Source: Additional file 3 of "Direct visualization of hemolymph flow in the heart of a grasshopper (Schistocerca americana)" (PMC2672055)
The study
The authors inject microbubbles as tracer particles into living male grasshoppers and film the dorsal abdomen by synchrotron x-ray phase-contrast imaging, to watch hemolymph, heart and tracheae inside an opaque body.

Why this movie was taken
It is one of two views given as typical of hemolymph in the heart. Single greyscale panel, lateral transmission projection (depths overlap); dorsal up, anterior right. Mostly the 5th abdominal segment, with the start of the 4th at right; the segment boundary is on the right. The dorsal edge of the abdomen is near the top. Diagonal lines from lower left to upper right are margins of the x-ray transparent Kapton holding tube, whose outer boundary is at the top. Main tracheal trunks are in view. Round structures can be air bubbles (10–150 µm); air sacs may also look round. No dyes. Field 1.3 × 0.9 mm; recorded at 30 frames/s; printed clock 16:34:59 to 16:35:03.

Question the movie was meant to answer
How do bubbles in the heart move over time, and do the surrounding structures, including the tracheal trunks, move or change shape?

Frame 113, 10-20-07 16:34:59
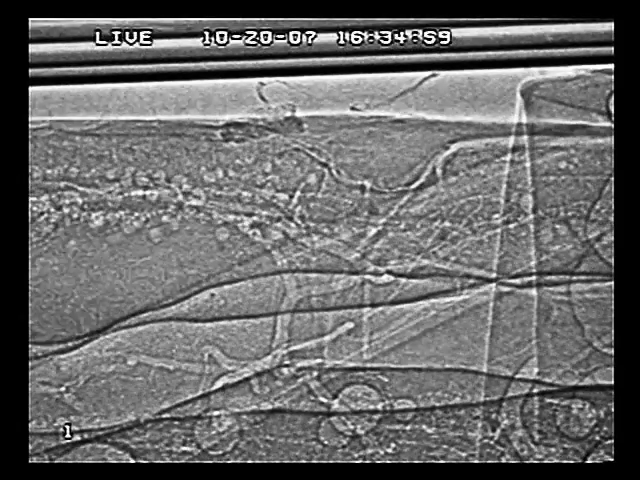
This is the dorsal circulatory and respiratory plumbing of a living grasshopper's abdomen. The heart, a thin-walled muscular tube, runs lengthwise beneath the dorsal cuticle. In insects generally, hemolymph enters it through paired ostia, and waves of muscle contraction drive it along, commonly toward the head (PMC10036482), although reversal occurs in some groups such as mosquitoes (PMC6121077). Oxygen travels separately, as gas in tracheae, so hemolymph mainly carries nutrients, hormones, wastes and hemocytes. Hemolymph has almost no x-ray contrast of its own. The injected bubbles supply gas-liquid edges whose displacement can report flow, while the air-filled tracheae show whether breathing movements or heartbeat shift nearby tissue.

At this moment the tracheal system is inflated: branching tubes cross the dorsal tissue, and a broad, paler zone deeper in the body is probably two main trunks, left and right, overlapping in this side view. Its two upper dark margins both have their bright, air-side fringe below, and its two lower margins have it above, so they are two dorsal and two ventral walls. Where the two upper margins meet, near the segment boundary and again posteriorly, the trunks overlap in projection; neither need be narrow there. Below the dorsal cuticle, a longitudinal band of small round bodies, roughly 20–30 µm across, crowds the posterior part of the segment. They are probably bubbles in or beside the heart, though fat body or small air sacs could overlap them. The larger ventral circles could be bubbles or air sacs. The heart wall is not clearly resolved, and one frame cannot reveal its contraction phase or flow direction.

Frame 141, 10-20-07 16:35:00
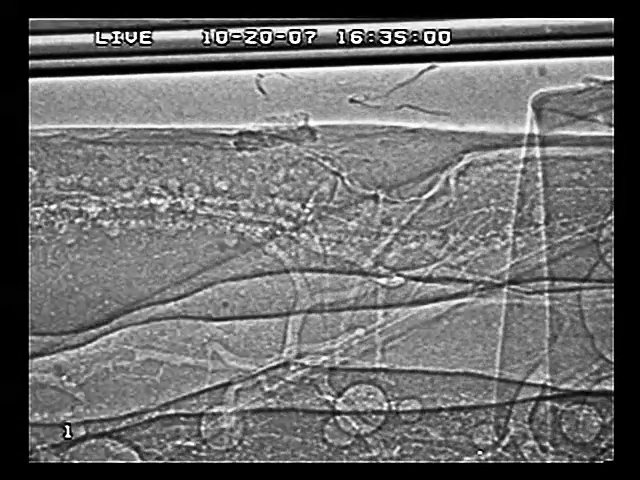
The heart carries hemolymph headward in this interval. In the strand of small bodies beneath the cuticle, some bubbles drift toward the segment boundary at up to roughly 0.25 mm/s, while the tissue between strand and cuticle keeps pace with the body wall. The bodies in the most dorsal row also ride with the wall, so they probably lie outside the stream. The strand thins in the middle of the interval and thickens again at its end, with fine bubbles reappearing along its ventral side, as expected of pulsed delivery. The heart wall is unresolved, so contraction and refilling remain inferences.

The viscera meanwhile make one rhythmic swing in about a second. The deeper round bodies move roughly 40 µm posteriorly and 30 µm dorsally, then return. Over the second half of the interval, the dorsal cuticle and segment boundary instead creep about 25 µm forward and 15–20 µm ventrally without returning, so the organs are not simply riding on the wall; gut or other visceral muscle and abdominal breathing muscles may act on different rhythms.

The main tracheal trunks rise and sink with the viscera and their branches bend, but they stay air-filled and their dorsal and ventral walls move together.

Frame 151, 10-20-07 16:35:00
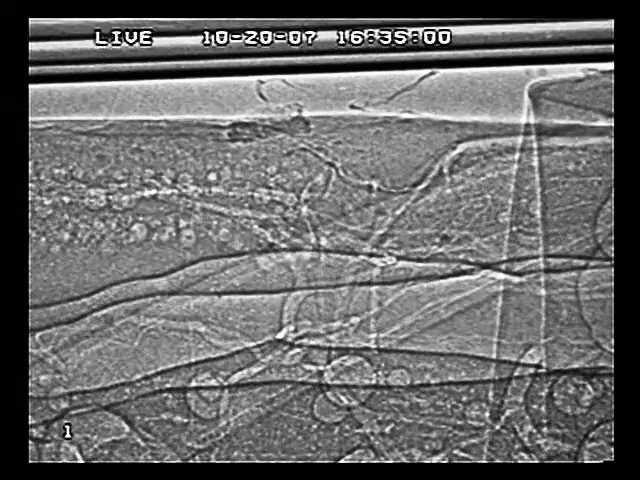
A new pulse of bubble-laden hemolymph enters this stretch of heart while the abdomen lifts its contents. Bubbles along the persistent strand stream headward at roughly 0.3 mm/s, clearly faster than the small posterior slip of the body wall. By the end, a second, ventral row of bubbles runs well below the strand, some 50–70 µm deeper, with a clearer space between. This could mean that the heart is widening as it refills, or that bubbles are spread through the depth of a fast stream rather than collected along its upper side; the unresolved heart wall leaves both open.

The lift takes a fraction of a second and is most likely a breathing or postural stroke. The dorsal cuticle and segment boundary rise about 20 µm and slip slightly posteriorly, reversing much of their earlier ventral creep, while the deep round bodies rise about 55 µm.

The tracheal trunks rise with the organs and with a branch joined to them, while the holding tube's edge shifts the other way. Away from the posterior end, each trunk's dorsal and ventral walls rise together at nearly constant spacing, so the trunks are displaced rather than inflated or collapsed.

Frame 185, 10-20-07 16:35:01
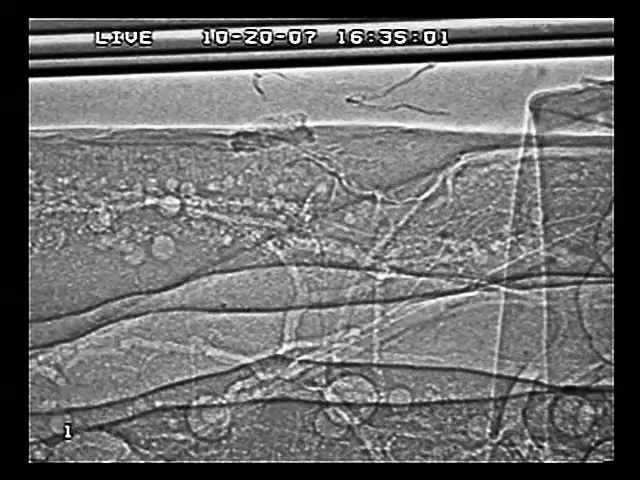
The heart now carries a train of bubble-laden hemolymph toward the head. Within about a fifth of a second, the ventral row becomes dense and continuous across the segment boundary into the fourth segment. At first its bubbles almost hold their place while the body wall slides posteriorly past them. Then they move headward themselves: single bubbles advance about 60 µm in 0.3 s, and those nearer the boundary go faster, probably 0.4 mm/s or more, before becoming too quick to follow. The row has gone from view in both segments about half a second after its peak. The few large bubbles left posteriorly then stop, slipping about 10 µm backward relative to the wall, so flow is pulsed, with at most a slight reversal. The dorsal row rides with the cuticle throughout and probably lies outside the stream.

In the last frame alone, bubbles, one about 50 µm across, flash up roughly 90 µm below the strand and near the boundary. Neighbouring frames show only faint streaks there, so fast bubbles probably smear out of view, and a cleared row need not be an empty heart. The row also rises toward the strand while flow is slow, by wall contraction or simply by floating upward.

Meanwhile the dorsal cuticle sinks about 25 µm and the organs and trunks 30–40 µm, reversing part of the earlier lift. The trunks ride along without collapsing.

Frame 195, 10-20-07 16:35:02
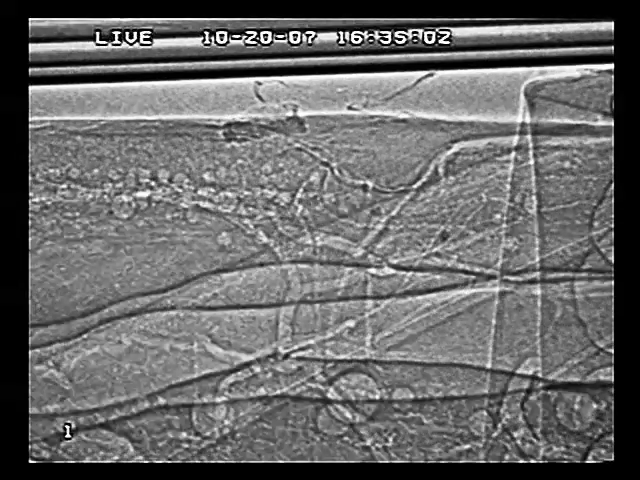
The heart delivers another short headward surge. A large bubble, about 50 µm across, that had been parked under the posterior strand moves about 50 µm toward the segment boundary in 0.2 s, roughly 0.25 mm/s, while the body wall slides slightly the other way. Small bubbles crowd behind it in the posterior part of the segment and then thin out as it slows. The bubbles seen deeper in the body and near the boundary at the start are present for that one frame only, which fits bubbles passing too fast to be seen in the next. The surge begins before the dorsal wall rises, so the wall's movement does not cause it.

The dorsal cuticle and segment boundary then rise about 25 µm and slip slightly posteriorly, in roughly 0.15 s, carrying the most dorsal row of bodies with them. The deep round bodies and tracheal trunks first drift forward and slightly ventrally, about 20 µm, then return, with little net change. The dorsal abdomen therefore deepens, perhaps in passive re-expansion after a breathing stroke, though a postural movement is possible. Both trunks stay open without obvious inflation or collapse.

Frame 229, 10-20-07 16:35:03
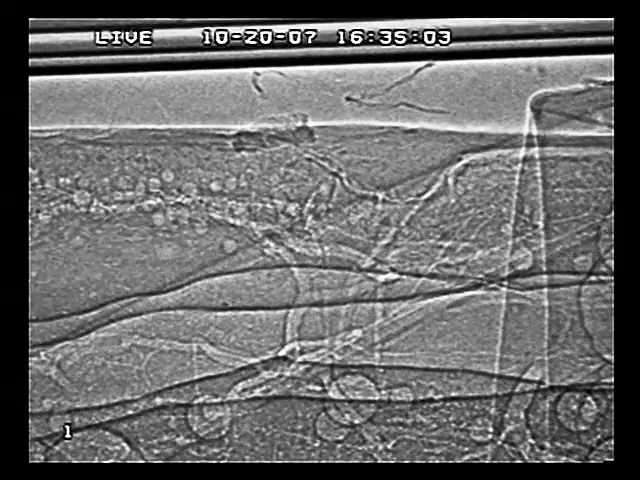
The heart fills again, and bubbles run headward through it. Over roughly half a second the ventral row thickens in the posterior part of the segment, its bubbles streaming toward the segment boundary at about 0.3–0.6 mm/s. The large bubble that surged earlier travels on in the same direction, stopping and starting, and gains nearly 90 µm along the strand in about two thirds of a second. Bubbles then appear as far as the boundary and into the fourth segment. Within about a fifth of a second, the ventral band thins, leaving a few larger bubbles, two of them parked near the boundary. The body wall moves only tens of micrometres, so this is transport in the lumen, aimed at the head.

The ventral edge of the band drops tens of micrometres from the strand during filling and rises as it thins. The lumen may be widening in diastole and narrowing in systole, but bubbles mixed through a fast stream and floating up in a slow one would look much the same.

Meanwhile, the dorsal cuticle and segment boundary sink about 20–30 µm and edge forward, while the deep round bodies rise, sink by about 60 µm, and return nearly to their starting depth. This shallows the dorsal abdomen, perhaps as an expiratory stroke. The trunks follow the viscera but stay open.

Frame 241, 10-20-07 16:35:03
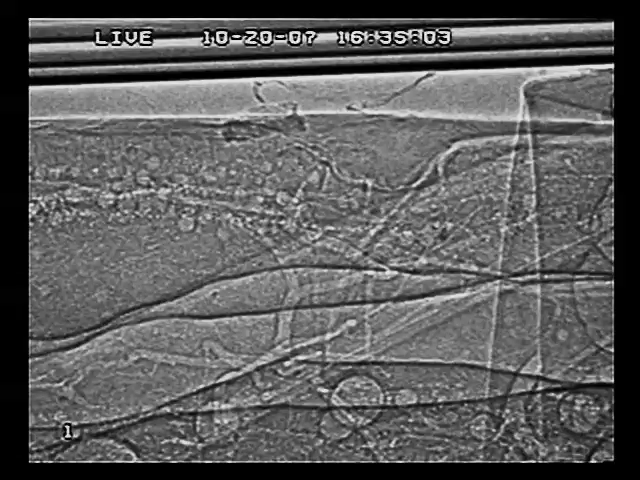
The heart takes in another batch of bubbles as the dorsal abdomen re-expands. In about 0.4 s the single strand becomes two rows some 40 µm apart; the ventral row is dense in the posterior segment and thinner toward the boundary. The bubbles in the strand edge headward again, at roughly 0.1 mm/s relative to the body wall, so the row is being supplied from behind. The strand rises with the cuticle while the ventral row stays near its old depth. The wall's lift may therefore help stretch the heart open in diastole, probably through its suspensory attachments, though sliding overlaps or bubbles held at a different depth could mimic this. A rounded body at the segment boundary moves with the boundary, up and slightly posteriorly, so it is either parked or outside the stream and does not report flow.

The dorsal cuticle rises about 25 µm, fastest late, while the holding tube's edge sinks about 20 µm, so this is not a shared shift. The deep round bodies slip slightly forward at nearly unchanged depth. The posterior trunks sink about 10 µm, and the walls of the two overlapping trunks draw closer together in projection; further forward the spacing between each trunk's dorsal and ventral walls barely changes, so the trunks shift and bend without visible narrowing.

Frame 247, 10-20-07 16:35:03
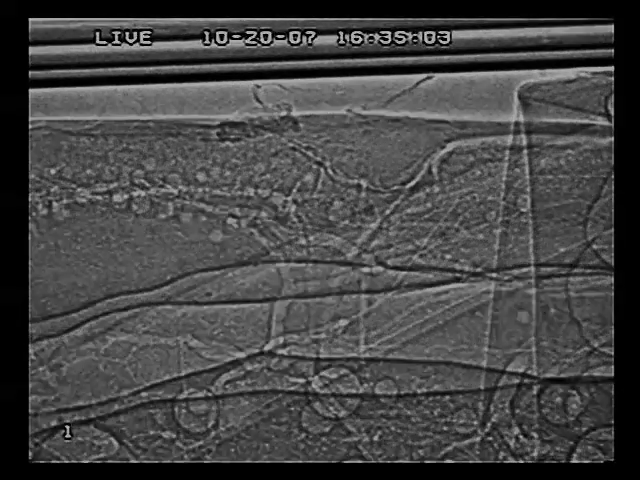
The heart probably goes from filling to emptying in about a fifth of a second. The ventral bubble row rises roughly 25 µm toward the nearly level strand, and its fine bubbles thin out, mostly near and beyond the segment boundary, leaving larger, discrete ones posteriorly (the image darkens here, but thinning precedes the softest frame). The dorsal cuticle keeps its lifted position, so wall elevation alone does not hold the row down. Active heart-muscle contraction would explain this, but bubbles floating up as flow slows, or a push from the viscera below, could also raise the row, and the heart wall itself is not seen. No bubble can be followed securely through this stroke, so it neither supports nor weakens the headward flow seen before.

At the same time the viscera make a fast stroke. The deep round bodies swing about 40 µm posteriorly and 20 µm dorsally, resembling the swing near the movie's start, whereas cuticle and segment boundary slip only about 10–15 µm posteriorly. The posterior trunks rise about 20–30 µm but less than 10 µm nearer the boundary, and fine tracheal branches bend and realign. The trunks tilt without collapsing, so tissue movement, more than air emptying, probably moves them.

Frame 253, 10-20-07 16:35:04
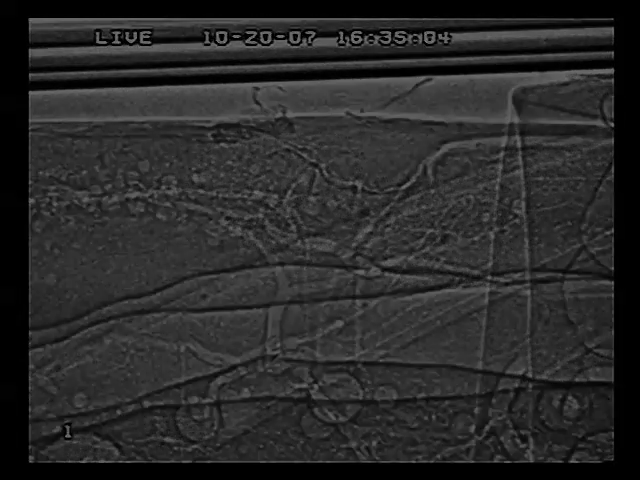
The heart probably stays between pulses and has not visibly begun another refill. Through these roughly 0.2 s its bubbles remain gathered in a compact posterior strand, with no second row dropping away ventrally. The fine bubbles toward and beyond the segment boundary thin further at first, which fits continued emptying or bubbles too fast to see, but the fading picture prevents any reading of later losses. No bubble can be followed securely here, so this interval adds nothing on flow direction.

The visceral stroke meanwhile pauses and turns. The three deep round bodies hold nearly still, then in the final moments sink together by about 15 µm with only a slight forward slip, those near the segment boundary no differently from those farther back. They therefore move as one soft mass, independent of the cuticle. The segment boundary settles about 10 µm posteriorly and slightly ventrally, and the posterior trunks sink about 15 µm with the organs. Both trunks stay air-filled and open, so this heart phase requires no obvious tracheal collapse.

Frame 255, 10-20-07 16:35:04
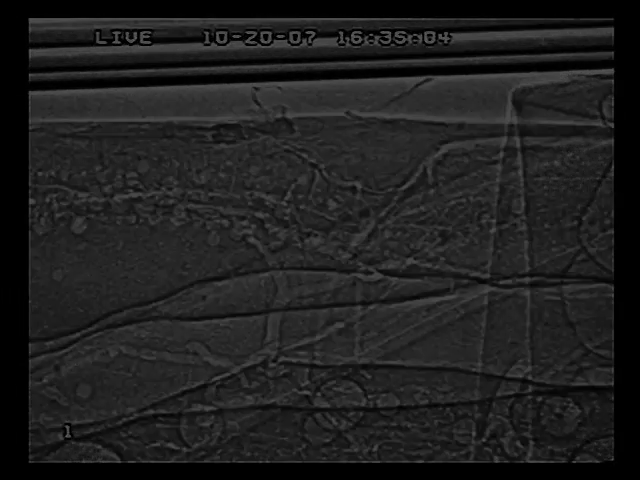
The heart may begin to refill as the visceral stroke relaxes. In the posterior part of the segment, the compact bubble strand loosens into a thin dorsal line and a ventral row some 30 µm below it, and a larger bubble stands out in the posterior ventral row, while the dorsal cuticle and segment boundary barely move. Bubbles can therefore spread ventrally without a wall lift, so the lift I linked to diastole may help but is not required; elastic recoil of the heart and its suspensory attachments is a possible cause, and new bubbles arriving from behind is another. The fading picture leaves the separation tentative and hides fine bubbles.

Below, the three deep round bodies sink together by about 15 µm and slip slightly forward, including the one near the boundary. The posterior trunks sink about 15 µm but only about 5 µm nearer the boundary, with the tube's outer edge almost fixed. They follow the soft organs, and stay open and gas-filled, so this phase of the heart involves no visible tracheal collapse.

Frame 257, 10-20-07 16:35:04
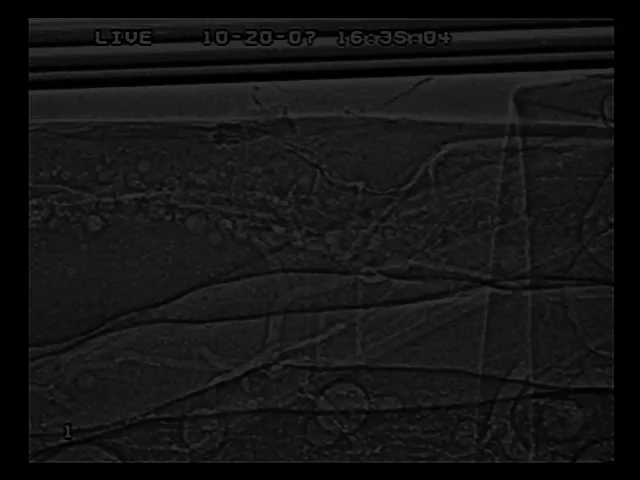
The heart is moving hemolymph toward the head again. One larger bubble in the posterior ventral row advances about 35 µm in a fifteenth of a second, roughly 0.5 mm/s, while the cuticle, the dorsal row and the deep organs shift by only a few micrometres. That difference is too large for sliding tissue alone, so headward transport in the lumen is the better reading, although it rests on a single bubble in a fading picture. The ventral row stays below the dorsal line but comes no further down, and its middle stretch thins to scattered larger bubbles; the fade makes any loss of fine bubbles uncertain. The refill suggested by the earlier separation is therefore neither completed nor ruled out.

The viscera keep relaxing together: all three deep round bodies slip forward and sink by only about 5 µm, the one near the segment boundary like the others. The posterior trunks sink a further 5–10 µm and stay open, so these internal movements require neither a cuticle stroke nor tracheal collapse.

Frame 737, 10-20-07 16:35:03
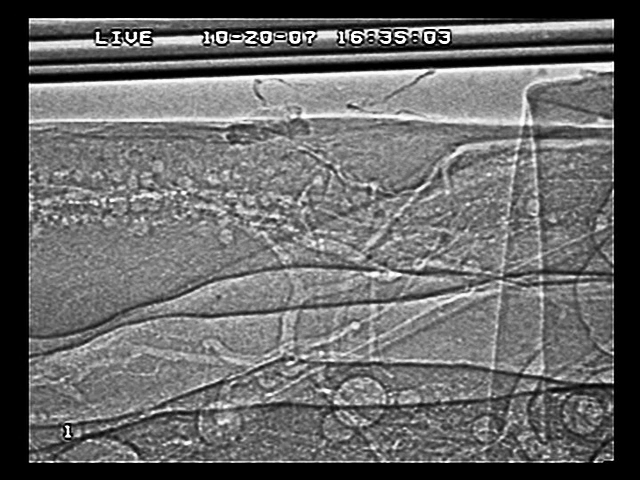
The animal has not run backwards: after a title, the same seconds are shown again at one third of their real speed, and the clock here, 16:35:03, lies about two thirds of a second before the end of the first showing. Slowed down, the heart's transport becomes readable. Bubbles beneath the strand move toward the head in surges, from near standstill to roughly 0.2–0.6 mm/s, while tissue just dorsal to them keeps station with the body wall. One large bubble gains about 150 µm in 1.3 s, with pauses and a slight backslip between surges. Net flow in this stretch is therefore headward and pulsed. At this moment the heart is probably being resupplied: fine bubbles pack two rows in the posterior part of the segment, the ventral row thinning toward the boundary.

Read in true time order, from this moment to the end of the first showing, the dorsal cuticle, segment boundary and deep round bodies all shift roughly 30–45 µm posteriorly. The segment therefore slid largely as a unit, probably by abdominal telescoping, with smaller visceral movements added. The trunks are open at both moments.

The dark ending of the first showing was an editing fade, so fine-bubble losses read there are weak evidence for emptying.

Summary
The grasshopper's heart is a muscular dorsal vessel that pumps hemolymph, while air-filled tracheae carry oxygen. Injected bubbles provide contrast, although other bodies overlap them. From 16:34:59 to 16:35:04 bubbles beneath the dorsal strand moved headward in surges, with pauses between. A dense train filled the ventral row across the segment boundary around 16:35:00 to 16:35:01, held nearly still, then accelerated forward and left view; shorter surges followed at 16:35:02 and 16:35:03. The most dorsal row rode with the body wall and probably lay outside the stream.

The dorsal cuticle rose and sank about 20–30 µm roughly every 1.4–1.5 s, perhaps with breathing or posture. The deep round bodies and tracheal trunks swung up to about 60 µm on a partly different rhythm. The trunks stayed gas-filled. The sequence is then repeated at one third speed, and the clock's return is that replay. The fade weakens the late readings of the first showing.

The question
Bubbles in the heart move headward, in pulses. Tracked bubbles and moving streaks run from near zero to roughly 0.2–0.6 mm/s, while tissue just above them stays fixed to the body wall. One large bubble gained about 150 µm in 1.3 s. Between surges some slip back about 10 µm relative to the wall; no sustained reversal is seen. The fastest phases cannot be followed at 30 frames/s. When the ventral row appears to clear, bubbles may be moving too fast to see: in one frame at 16:35:01 they appear across the cleared region, then vanish.

Cuticle, viscera and trunks all move. The dark lines deep in the body are two dorsal and two ventral walls, so probably the left and right trunks overlapping. Away from the posterior end, the wall-to-wall distance stays nearly constant, about 185–190 µm for one pair. The trunks are therefore carried and bent, with no obvious pumping or collapse; their posterior caliber is less certain.

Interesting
1. The left and right trunks shift relative to each other. Their dorsal walls coincide posteriorly at 16:34:59 and stand tens of micrometres apart around 16:35:01, which looks like pinching and opening but is mainly changing overlap. The body may roll, or viscera may push one side more. The overlap is fairly certain, the cause is not; two-angle imaging would separate them.

2. Deep organs partly uncouple from the body wall. Just before 16:35:04 the round bodies swung about 40 µm while the cuticle slipped about 10–15 µm. Gut or other visceral muscle may stir hemolymph independently of breathing. I am fairly confident of the uncoupling; simultaneous muscle recordings and spiracle CO₂ measurements could test its cause.

3. Bubbles gather into a tight row when flow is slow and lie deeper when it is fast. Wall contraction could draw the row up, but bubbles of this size would also float up tens of micrometres in a few tenths of a second. The heart's diameter therefore cannot be read from the row. Inverting the animal, or imaging the wall directly, would distinguish them; inversion could also test whether the persistent dorsal row is trapped bubbles or tissue such as pericardial cells or fat body.

